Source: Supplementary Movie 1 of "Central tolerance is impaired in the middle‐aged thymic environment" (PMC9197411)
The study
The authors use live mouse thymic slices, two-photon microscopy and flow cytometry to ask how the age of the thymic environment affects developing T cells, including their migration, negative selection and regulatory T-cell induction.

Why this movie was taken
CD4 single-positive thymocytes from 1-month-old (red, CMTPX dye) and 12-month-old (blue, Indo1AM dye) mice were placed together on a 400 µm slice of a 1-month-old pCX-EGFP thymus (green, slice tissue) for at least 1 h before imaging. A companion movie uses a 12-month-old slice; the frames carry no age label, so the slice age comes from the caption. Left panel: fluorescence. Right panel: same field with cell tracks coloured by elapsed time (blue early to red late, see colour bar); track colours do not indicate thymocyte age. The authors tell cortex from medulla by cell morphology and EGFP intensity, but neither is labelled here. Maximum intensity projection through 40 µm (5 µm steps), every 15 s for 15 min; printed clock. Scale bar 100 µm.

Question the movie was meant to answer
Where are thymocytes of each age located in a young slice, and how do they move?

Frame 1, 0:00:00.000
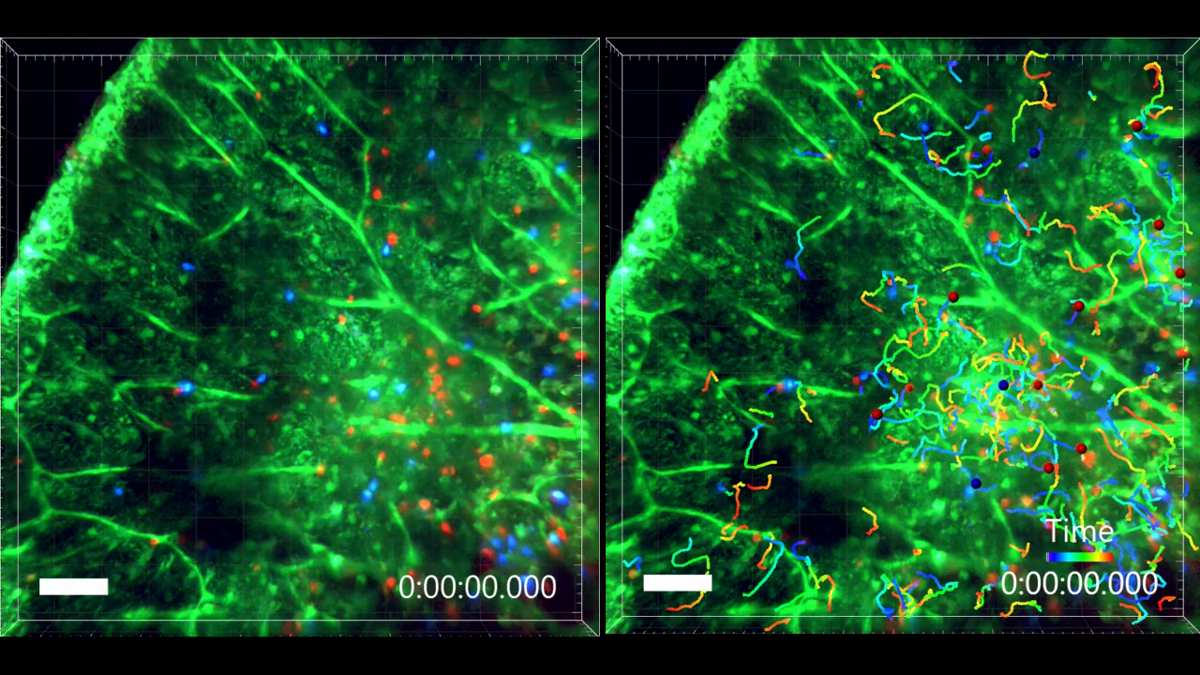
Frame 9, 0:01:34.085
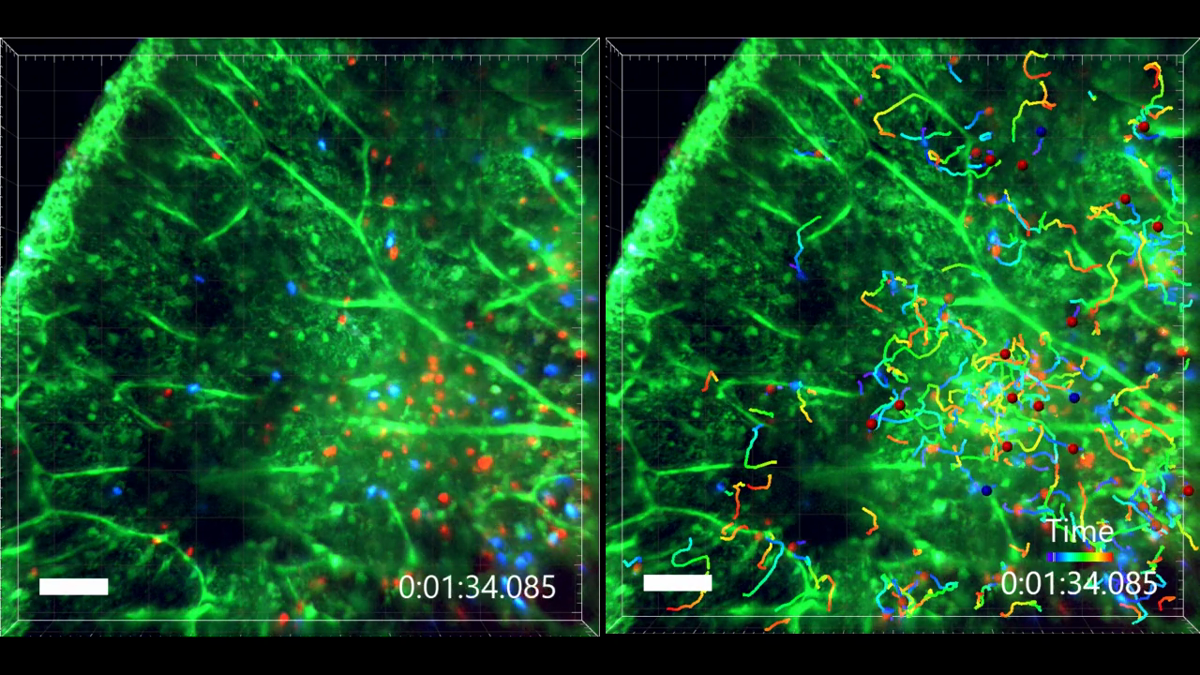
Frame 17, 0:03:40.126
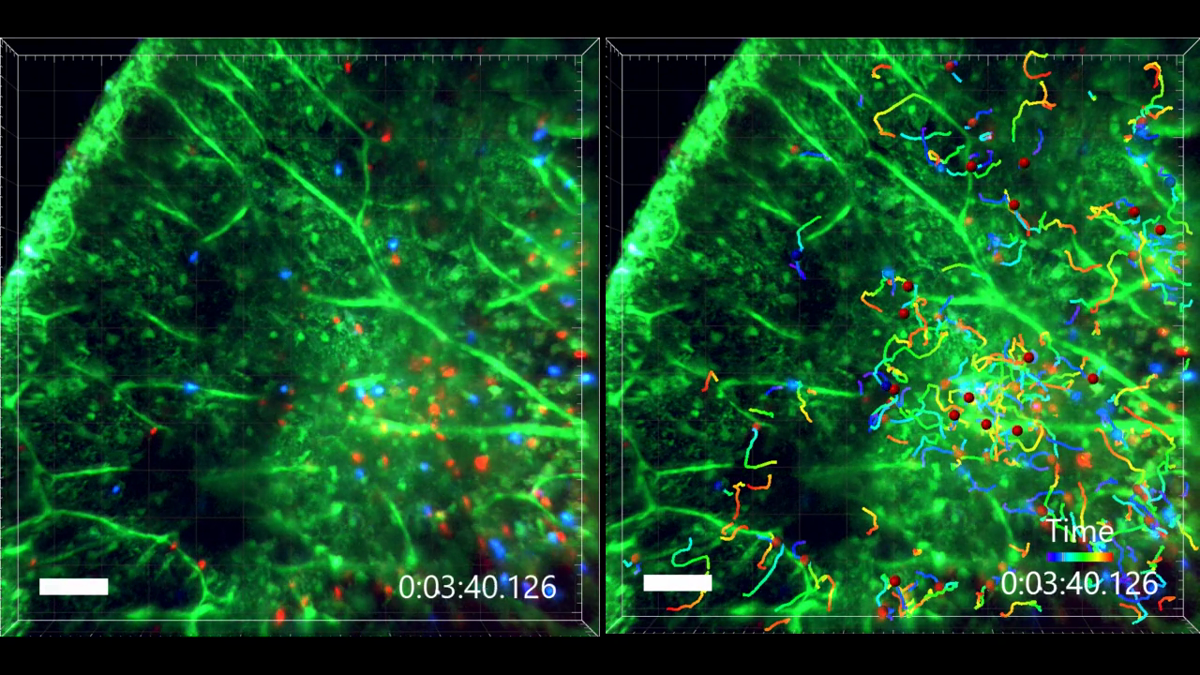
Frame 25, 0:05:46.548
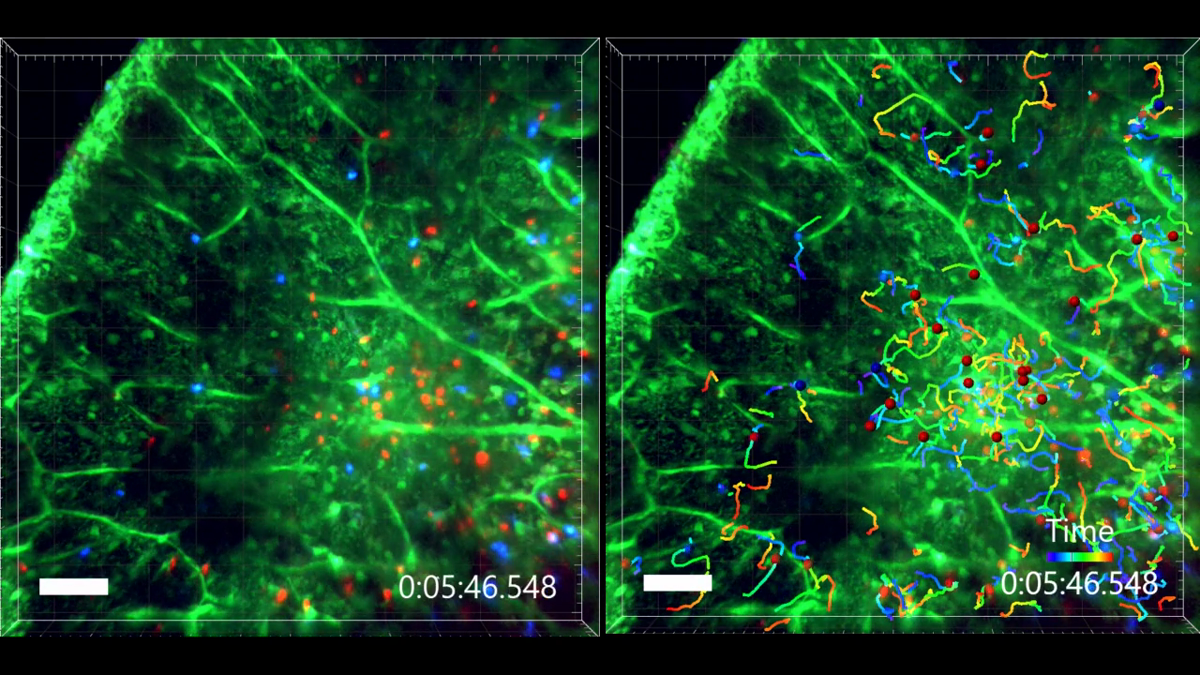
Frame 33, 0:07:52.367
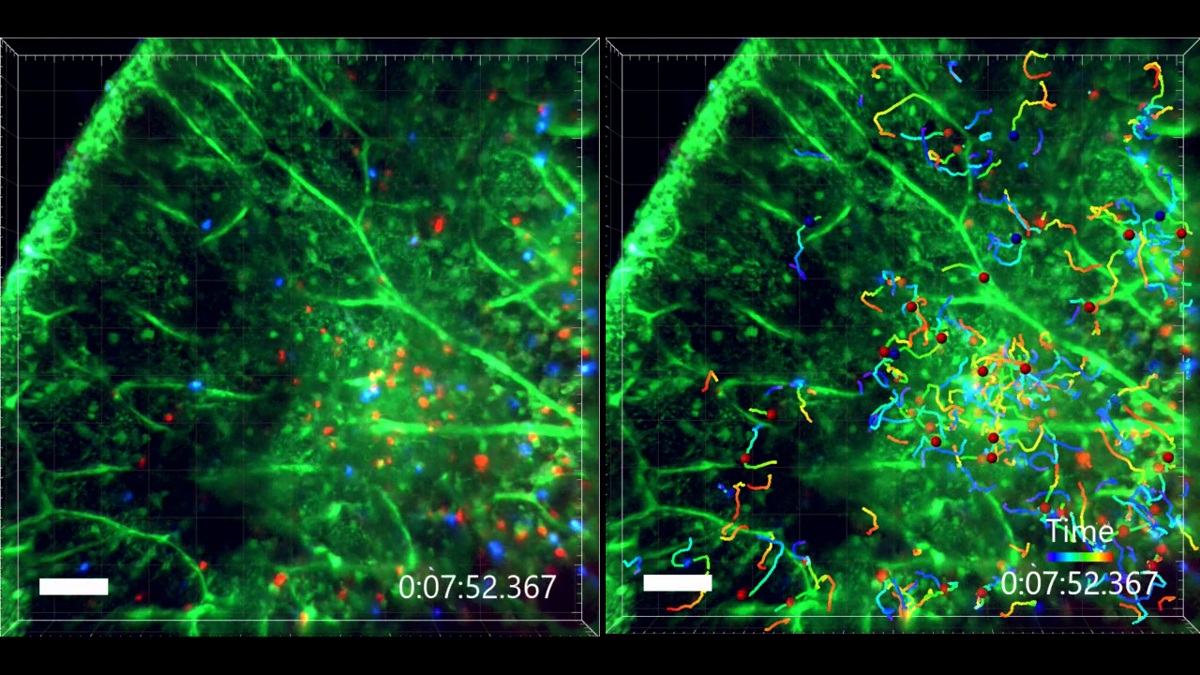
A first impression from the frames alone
One site holds thymocytes of both ages for many minutes, then releases them. Frames and notes: two Indo1AM (12-month) cells stay beside one irregular EGFP-bright cell from 0:00 to about 9:00. A young CMTPX cell joins by about 3:40 and is later wedged between them. The pair then drifts about 30 µm apart while cells nearby keep moving. Established knowledge: antigen-activated thymocytes slow near presenting cells in slices. Inference: the host cell may be a dendritic or epithelial cell serving as a shared contact hub for both ages, and the late release argues against dead or trapped cells. A tight space or overlap in depth could look the same.

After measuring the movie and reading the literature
Young and old thymocytes linger beside one cell
At one bright green structure in one movie, two developing T cells from an older mouse and at least one from a young mouse crowd together for several minutes and later part, but they keep jostling instead of stopping, and one such gathering is not clearly more than chance would give.

The claim that a shared cell holds thymocytes of both ages needs four tests this file cannot give: depth-resolved contact, a marker for the host, a calcium ratio, and MHC blockade. What follows is one site in one movie.

CD4 single-positive thymocytes scan self-antigen on presenting cells in the medulla. The first reader saw two 12-month (blue) and one 1-month (red) cell held for nine minutes at a green host cell, then released. The gathering is real: two blue cells sit below an elongated green structure and a red cell slips between. Drift is below one pixel. The timing differs. A is near the structure for most of frames 9-43, B arrives only near frame 17, and both centres are within 10 µm for about three minutes. They do not leave together: A goes after 10:45, dimming, while B returns at frame 48 and leaves after about 12:37.

They do not stop. A and B step at 14-15 µm/min, position error included, within a radius of 5-7 µm. The paper's mean on young slices is about 14; immobile red cells here read 2.5-7. That excludes death for these two cells, and weakens antigen-triggered arrest.

Is the site special? Evidence points both ways. It is 1 of 465 blue pairs close for 20 frames or more, and 2 of 16 green structures hold two blue and one red long stayers. Yet randomly placed tracks match the pair in 55% of runs, 22-46% using mobile cells only, and 12-31% when jittered around their own place. For a site chosen by eye, that is not significant, but does not exclude weak attraction. In the 12-month slice, mixed pairs stay close for up to 35 frames; a matching host was not tested.

Contact is untested. Red and blue share pixels while the red cell is wedged, meaning stacking or blur in a 40 µm projection. The structure is 50-60 µm long, parallel to vessel-like bars, with ubiquitous EGFP, so it may be a vessel or stromal segment. The authors' border passes at or near it.

The source paper reports density, speed and straightness and Figure 1b does not mark the site. The nearest paper opened, from the same laboratory, shows thymocyte aggregates and minutes-long contacts with mTECs and dendritic cells using calcium imaging, and warns that low speed does not identify activation. What remains new is one mixed-age example, expected when both ages share a slice.

My reading: crowding and confined wandering, about 60%; a presenting-cell hub or local attraction, 25%; projection overlap, 10%; a physical pocket, 5%.

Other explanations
(1) Antigen-presenting hub (mTEC, dendritic cell or macrophage) or other local attraction: about 25%. For: known aggregates around APCs; B's Rg of 4.6 µm and its return at frame 48; 1 of 465 pairs and 2 of 16 structures. Against: no arrest; Indo-1 collected in one band, so no ratio; ubiquitous EGFP gives no cell type; the lab states low velocity is not sufficient to identify activation. (2) Depth overlap with no contact, as the whole explanation: about 10%; it certainly contributes (shared red-blue pixels; A dims as it leaves). (3) Physical pocket or perivascular gap: about 5%; the structure is 50-60 µm long and runs roughly parallel to vessel-like bars. Dead or stuck cells: excluded for A and B by movement and departure, but not for other long stayers; several other co-stays include an immobile cell (minimum Rg 1.7-3 µm).

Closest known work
Nearest: PMC6525199 (Lancaster 2019, same lab; opened, passages read): activated thymocytes contact AIRE+ mTECs or DCs in live slices, mean contact lifetimes from about 5-20 to 25-50 min; activated OT-II cells form aggregates, read as nucleated by an APC; polyclonal CD4SPs also signal. Same: several thymocytes lingering for minutes at one site. Differs: APCs and calcium are marked there; here neither. Left as new: only that thymocytes from two donor ages share one such site, 1 example, and expected once both ages are mixed on one slice. PMC3660248 (Dzhagalov 2013; opened, passages): antigen causes arrest; 54% of viable thymocytes touch phagocytes anyway; describes earlier work with confined motile thymocytes making serial DC contacts. PMC2793676 (Le Borgne 2009): tried, not readable, known only through citing papers. PMC10325719 (eLife 2023; opened, passages): medullary entry in such slices; passages read do not cover shared dwell. PMC4528182 (review; only reference-list hits).

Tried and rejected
First automatic detection caught box ticks and green texture and was discarded. First host mask was too loose (all distances zero) and was redone at three thresholds. Automatic tracks of A and B swap or break at merges, so a two-cell linkage with visual checks was used. The first null (54%) was generous because it could place cells on immobile ones; stricter mobile-only and own-place nulls were added and gave 12-46%. The own-place jitter keeps the real pair as neighbours, so it is not independent of the finding. Drift, duplicate frames and dead cells do not explain the stay.

